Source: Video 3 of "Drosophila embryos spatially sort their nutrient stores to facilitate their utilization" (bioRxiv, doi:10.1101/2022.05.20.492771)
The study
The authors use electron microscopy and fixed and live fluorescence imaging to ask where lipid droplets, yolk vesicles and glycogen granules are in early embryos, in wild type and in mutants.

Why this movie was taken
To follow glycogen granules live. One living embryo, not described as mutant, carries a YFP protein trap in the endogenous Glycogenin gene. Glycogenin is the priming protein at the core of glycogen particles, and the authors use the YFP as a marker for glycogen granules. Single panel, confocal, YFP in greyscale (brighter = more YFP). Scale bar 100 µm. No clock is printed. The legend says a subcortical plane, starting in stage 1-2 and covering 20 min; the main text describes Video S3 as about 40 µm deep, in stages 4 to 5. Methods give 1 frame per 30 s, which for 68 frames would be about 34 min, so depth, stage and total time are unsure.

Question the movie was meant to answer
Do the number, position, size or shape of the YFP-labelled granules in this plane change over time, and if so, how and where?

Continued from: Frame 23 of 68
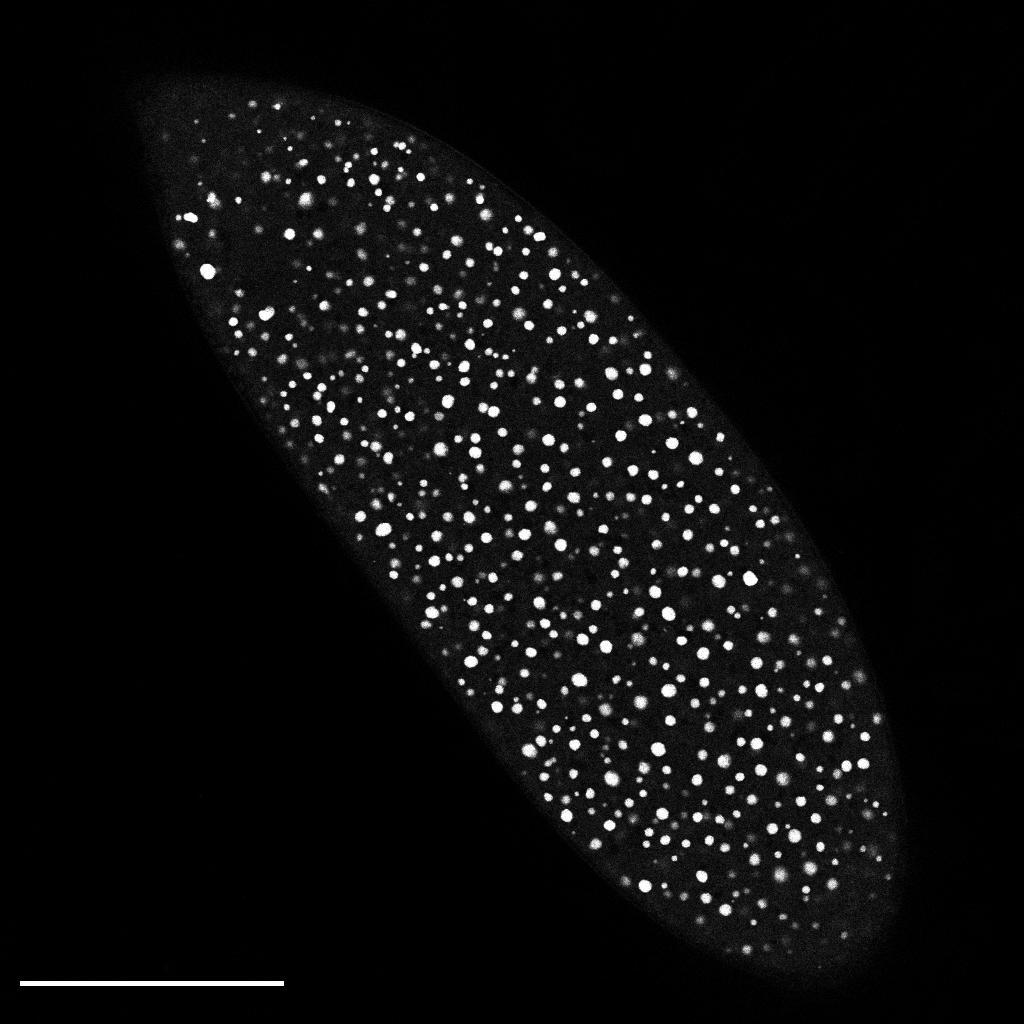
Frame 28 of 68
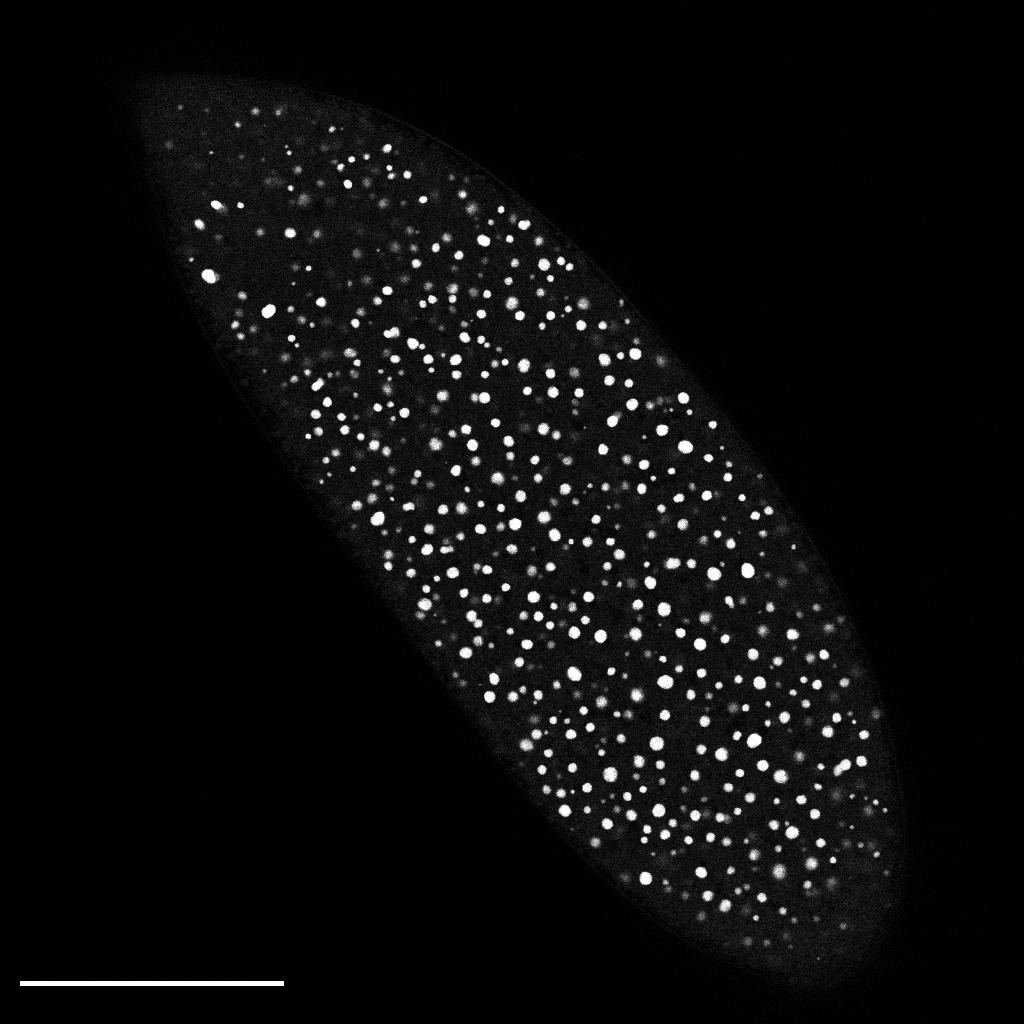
The embryo's interior nearly stops, then takes up a slower flow toward the pointed pole, while the cytoplasm's edge starts to pull inward at the pointed half. Beside the middle of the flatter flank, granules move well under 1 µm per frame at first and about 1.5 µm by the end, some 4 µm in all. Along the middle and pointed half of the convex flank they cover about 5-6 µm. Blunt-end granules have stopped drifting backward and follow by 1-3 µm. Near the pointed tip, granules turn and retreat 2-4 µm.

That retreat begins as the YFP haze draws back a few micrometres along the pointed half's flatter flank, and more weakly on its convex side. It leaves a dark, mottled margin inside a thin line that stays fixed, probably the vitelline envelope. Local cortical contraction would pull the surface in and squeeze cytoplasm away, though the cortex itself is unlabelled.

The pointed end loses many sharp granules, several fading almost in place. Because neighbouring granules stay bright, transport to another depth explains this better than glycogen consumption. The merged body beside the middle of the flatter flank stays single, compact and about 5.3 µm wide, which favours fusion over loss of a partner.

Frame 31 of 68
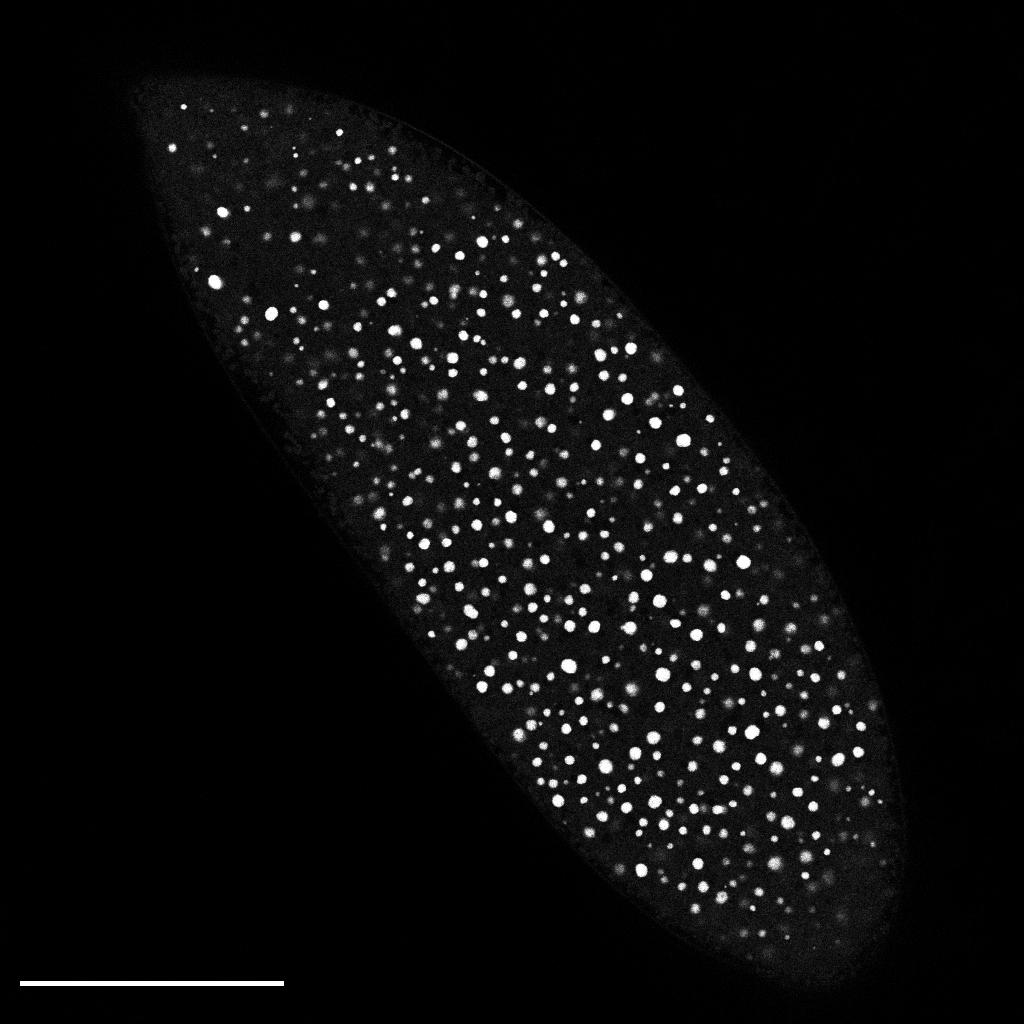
The embryo's interior changes from one-way flow toward the pointed pole to converging flow, much as before the surge. Granules in the blunt half still move about 3-3.5 µm toward the pointed pole, but slow from roughly 1.5 to 0.6 µm per frame. Meanwhile the backflow at the pointed pole, limited before to the tip's neighbourhood, strengthens and spreads, and granules there retreat about 2-3.5 µm, mostly in the last two frames. Midway between the streams, granules hardly move.

The inward pull of the cytoplasm's edge deepens on both flanks of the pointed half, most on the flatter one, where the dark margin also lengthens toward mid-embryo. Cortical contraction there is probably taking over as the drive, pressing the contents toward the blunt end.

Granules dim or vanish beside both flanks, notably the pointed half of the convex flank and the middle of the flatter one. Interior granules stay bright, so movement inward or out of the plane explains this better than consumption. Near the blunt end's convex flank, a touching pair now looks like one rounded body, while an interior doublet stays distinct.

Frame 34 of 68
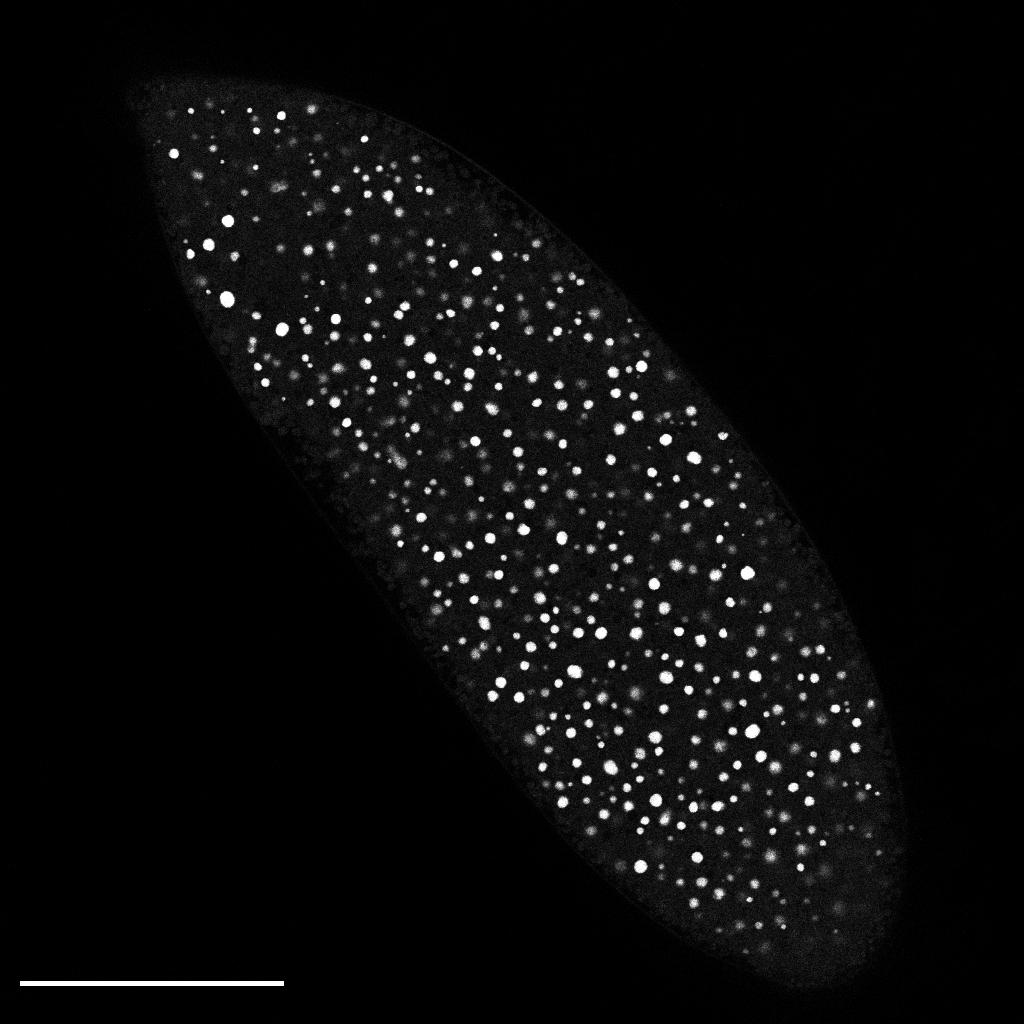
The embryo's interior has reversed, with a broad flow now running from the pointed pole toward the blunt one. Granules through most of the pointed half, at both flanks and mid-interior, travel about 7-8 µm together. They pick up from about 1.5 to 3 µm per frame, or 6 µm/min at 30 s per frame, roughly two-fifths of the earlier surge's peak. The movement fades farther back, and granules near the blunt tip still creep 1-3 µm the other way, so the streams keep converging.

The withdrawn stretch of the flatter flank moves along with the flow: the cytoplasm refills its margin nearest the pointed pole, while farther toward mid-embryo its edge now lies about 10 µm inside the fixed outer line. A patch of cortical contraction travelling away from the pole would probably both dent the surface like this and push the contents ahead of it.

Granules barely move at the very tip, yet several faint or absent ones there now shine brightly, so cytoplasm is probably rising or sinking into the plane. That supports transport over consumption for the earlier losses. In the convergence zone, several granules dim, probably leaving the plane; an elongated doublet keeps its shape, so contact need not mean rapid fusion.

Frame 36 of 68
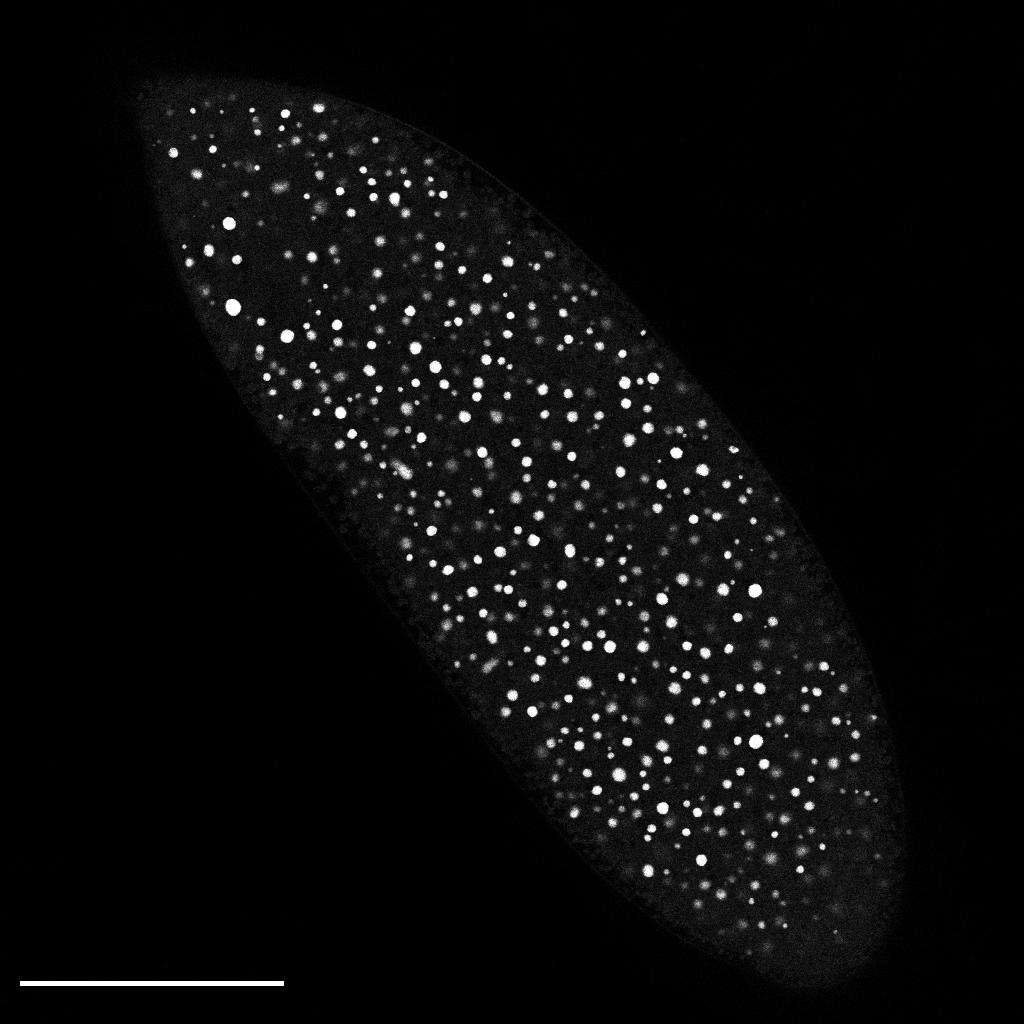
The reversed flow is sweeping down the embryo like a travelling front: it fades behind, in the pointed half, while it takes hold farther back. On the flatter side of the pointed half, large granules slow from about 2.5-3 to 1 µm per frame. Mid-embryo and along both flanks in the near blunt half, granules cover 5-7 µm over both frames. Farther back, granules that were creeping the other way have turned and speed up, from about 0.5-1.5 to 3 µm in the second frame, while those at the blunt tip barely move. The convergence zone has therefore shifted toward that tip.

The dark margin along the flatter flank stays deep just on the pointed side of mid-embryo and has closed nearer the pole, so the dent in the cytoplasm's surface follows the flow front. A cortical contraction travelling along the embryo would probably do this.

Faint granules near the pointed tip keep brightening in place, so cytoplasm probably still enters there from another depth. The elongated doublet beside the flatter flank brightens without rounding, and a second touching pair nearby now looks joined; overlap remains possible. Overall abundance looks unchanged.

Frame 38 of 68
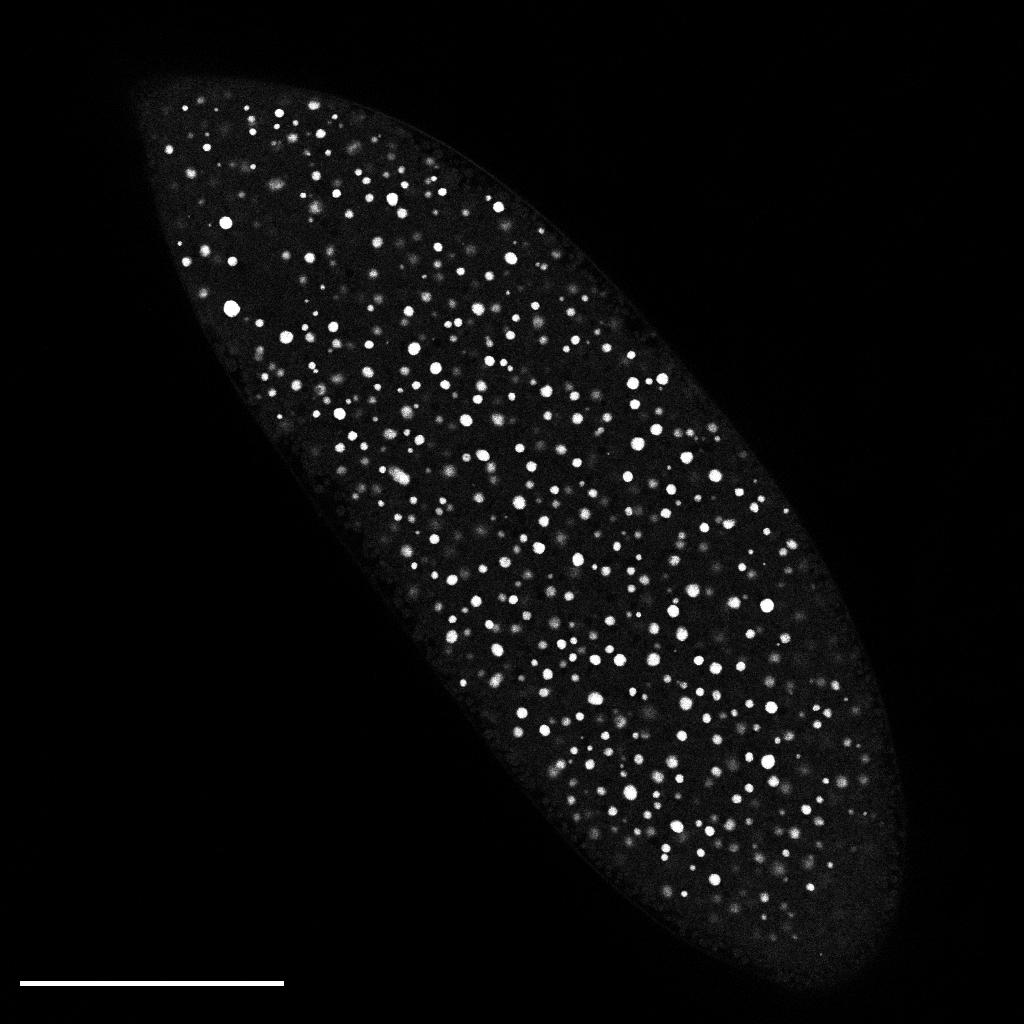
The front has now swept almost to the blunt end, where cytoplasm surges toward that pole at about half the peak speed of the earlier, opposite surge. Granules through the blunt half travel about 8-9 µm over the two frames, roughly 4-4.7 µm per frame, and even those close to the tip follow by about 6 µm. Behind the front, mid-embryo granules slow from about 3 to 2 µm per frame, the inner pointed half is almost still, and granules nearest the pointed tip creep back 1-2 µm. Flow thus diverges from the pointed half, mirroring the earlier surge, which probably reflects cortical drive moving along the embryo.

Where the stream meets the blunt end, granules dim and the granule-poor cap widens, while a bright granule appears near the pointed half's convex flank. Exchange with other depths fits both better than consumption or synthesis. The elongated doublet nearest the blunt half becomes compact but also dimmer, so fusion, rotation or defocus remain possible.

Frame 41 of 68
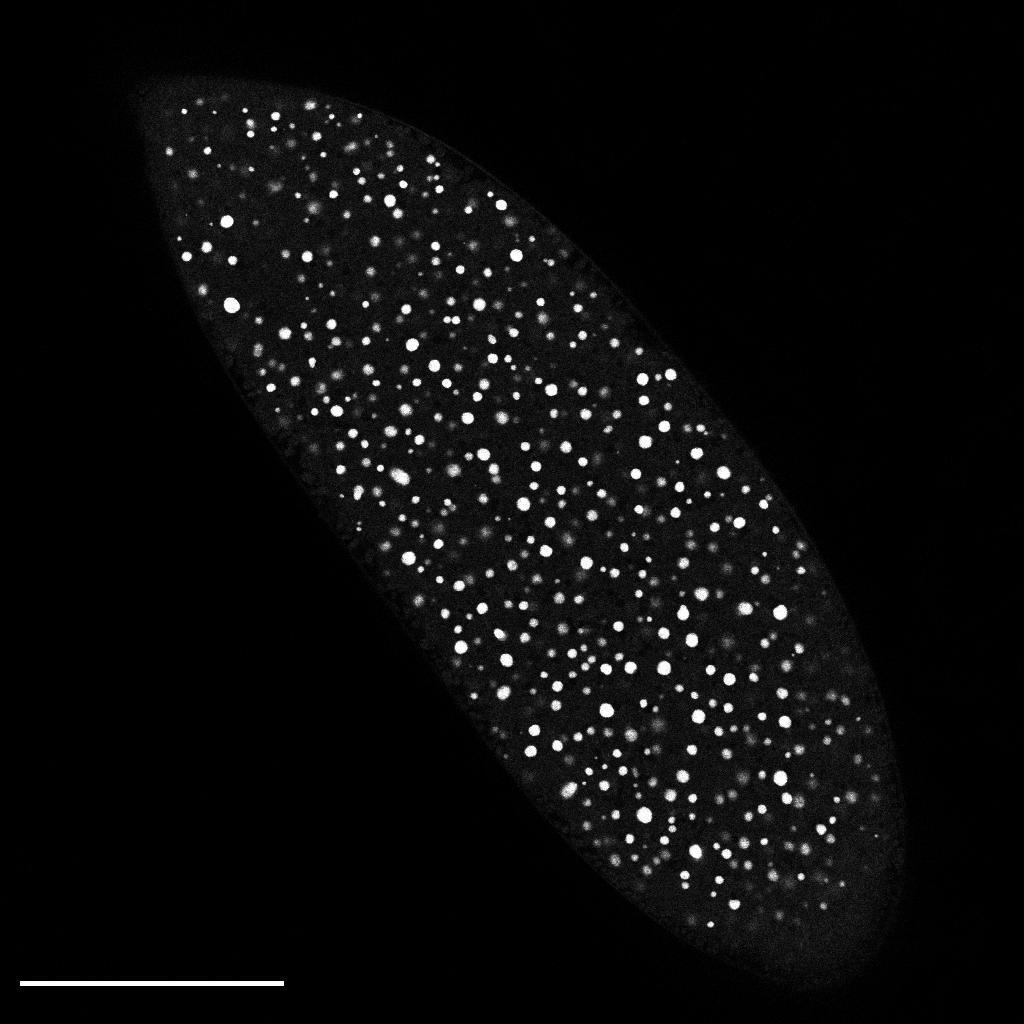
The surge toward the blunt pole is past its peak and fading from behind, as the earlier surge did. Granules near the blunt end's flatter side travel about 10-12 µm in three frames, slowing from roughly 4 to 3-3.5 µm per frame. Nearer mid-embryo they cover only 5-6 µm, and the inner pointed half drifts back just 1-2 µm.

Granules midway along the convex flank now head outward by 3-4 µm, while several beside the middle of the flatter flank brighten or appear. Cytoplasm is therefore probably rising or sinking into the plane there to replace what leaves, which explains the gains better than glycogen synthesis. Bright granules push into the blunt cap, while fainter ones ahead fade, probably leaving the plane.

The elongated doublet beside the mid-embryo's flatter flank brightens but stays oval. In the blunt half, a small granule touches a larger one and then shows only as a slight bump, so fusion or overlap remains possible. Overall abundance looks unchanged.

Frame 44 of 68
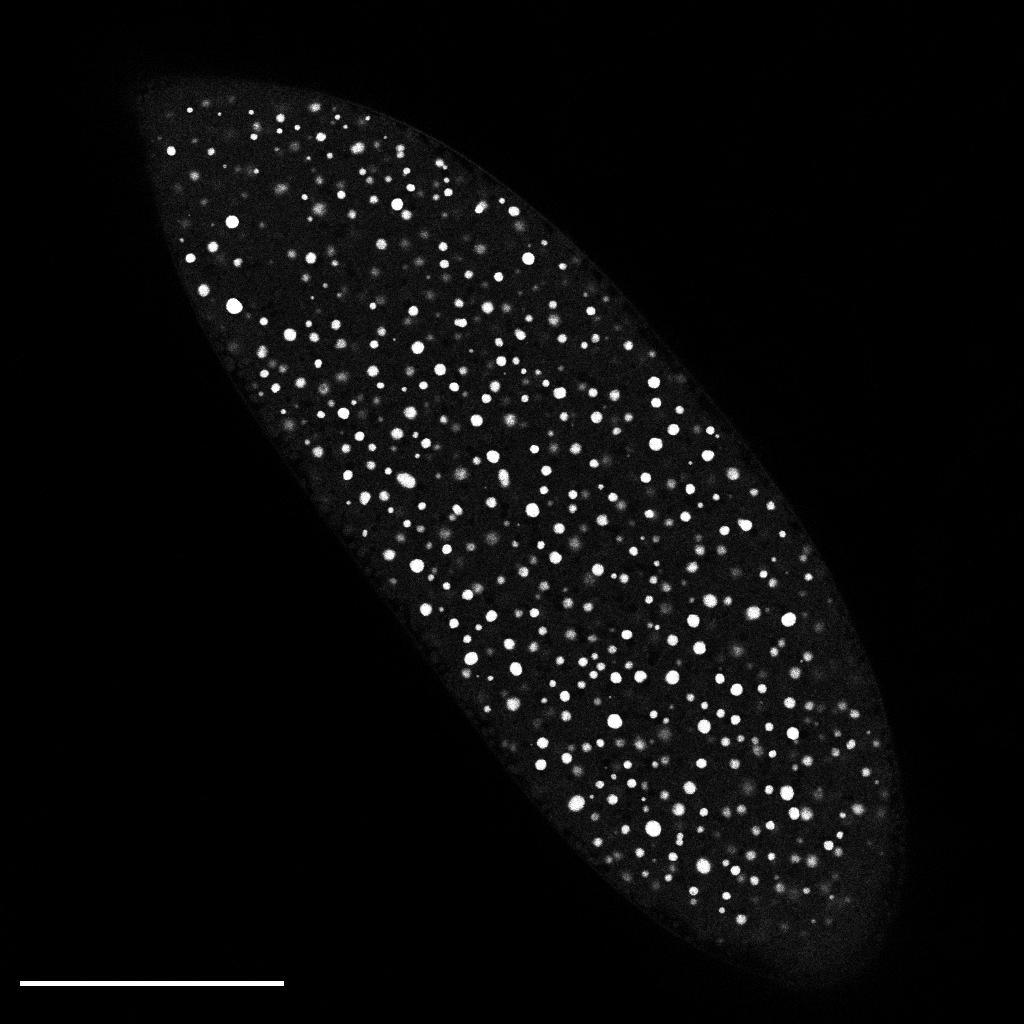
The surge toward the blunt pole keeps weakening, and a gentler oblique flow now moves nearly the whole interior the same general way. Blunt-half granules travel about 5-6 µm, slowing from roughly 2.5 to 1.5 µm per frame, and mid-embryo ones cover 3-4.5 µm. The pointed half has stopped drifting back: its granules shift 1-3 µm toward the convex flank and the blunt end, and 3-5 µm beside that flank. The cytoplasm has nearly refilled the dark margin along both flanks of the pointed half, so the travelling cortical contraction that probably drove this surge is relaxing.

Several granules along the flatter flank brighten while a large one near the convex flank fades, so cytoplasm probably enters the plane on one side and leaves on the other. That needs no synthesis or consumption of glycogen.

The bumped granule in the blunt half now looks round, and an elongated body near the blunt end's flatter flank rounds up while brightening, so defocus explains it less well. Fusion gains support: the mid-embryo doublet stays oval but is slowly shortening at an unchanged projected area.

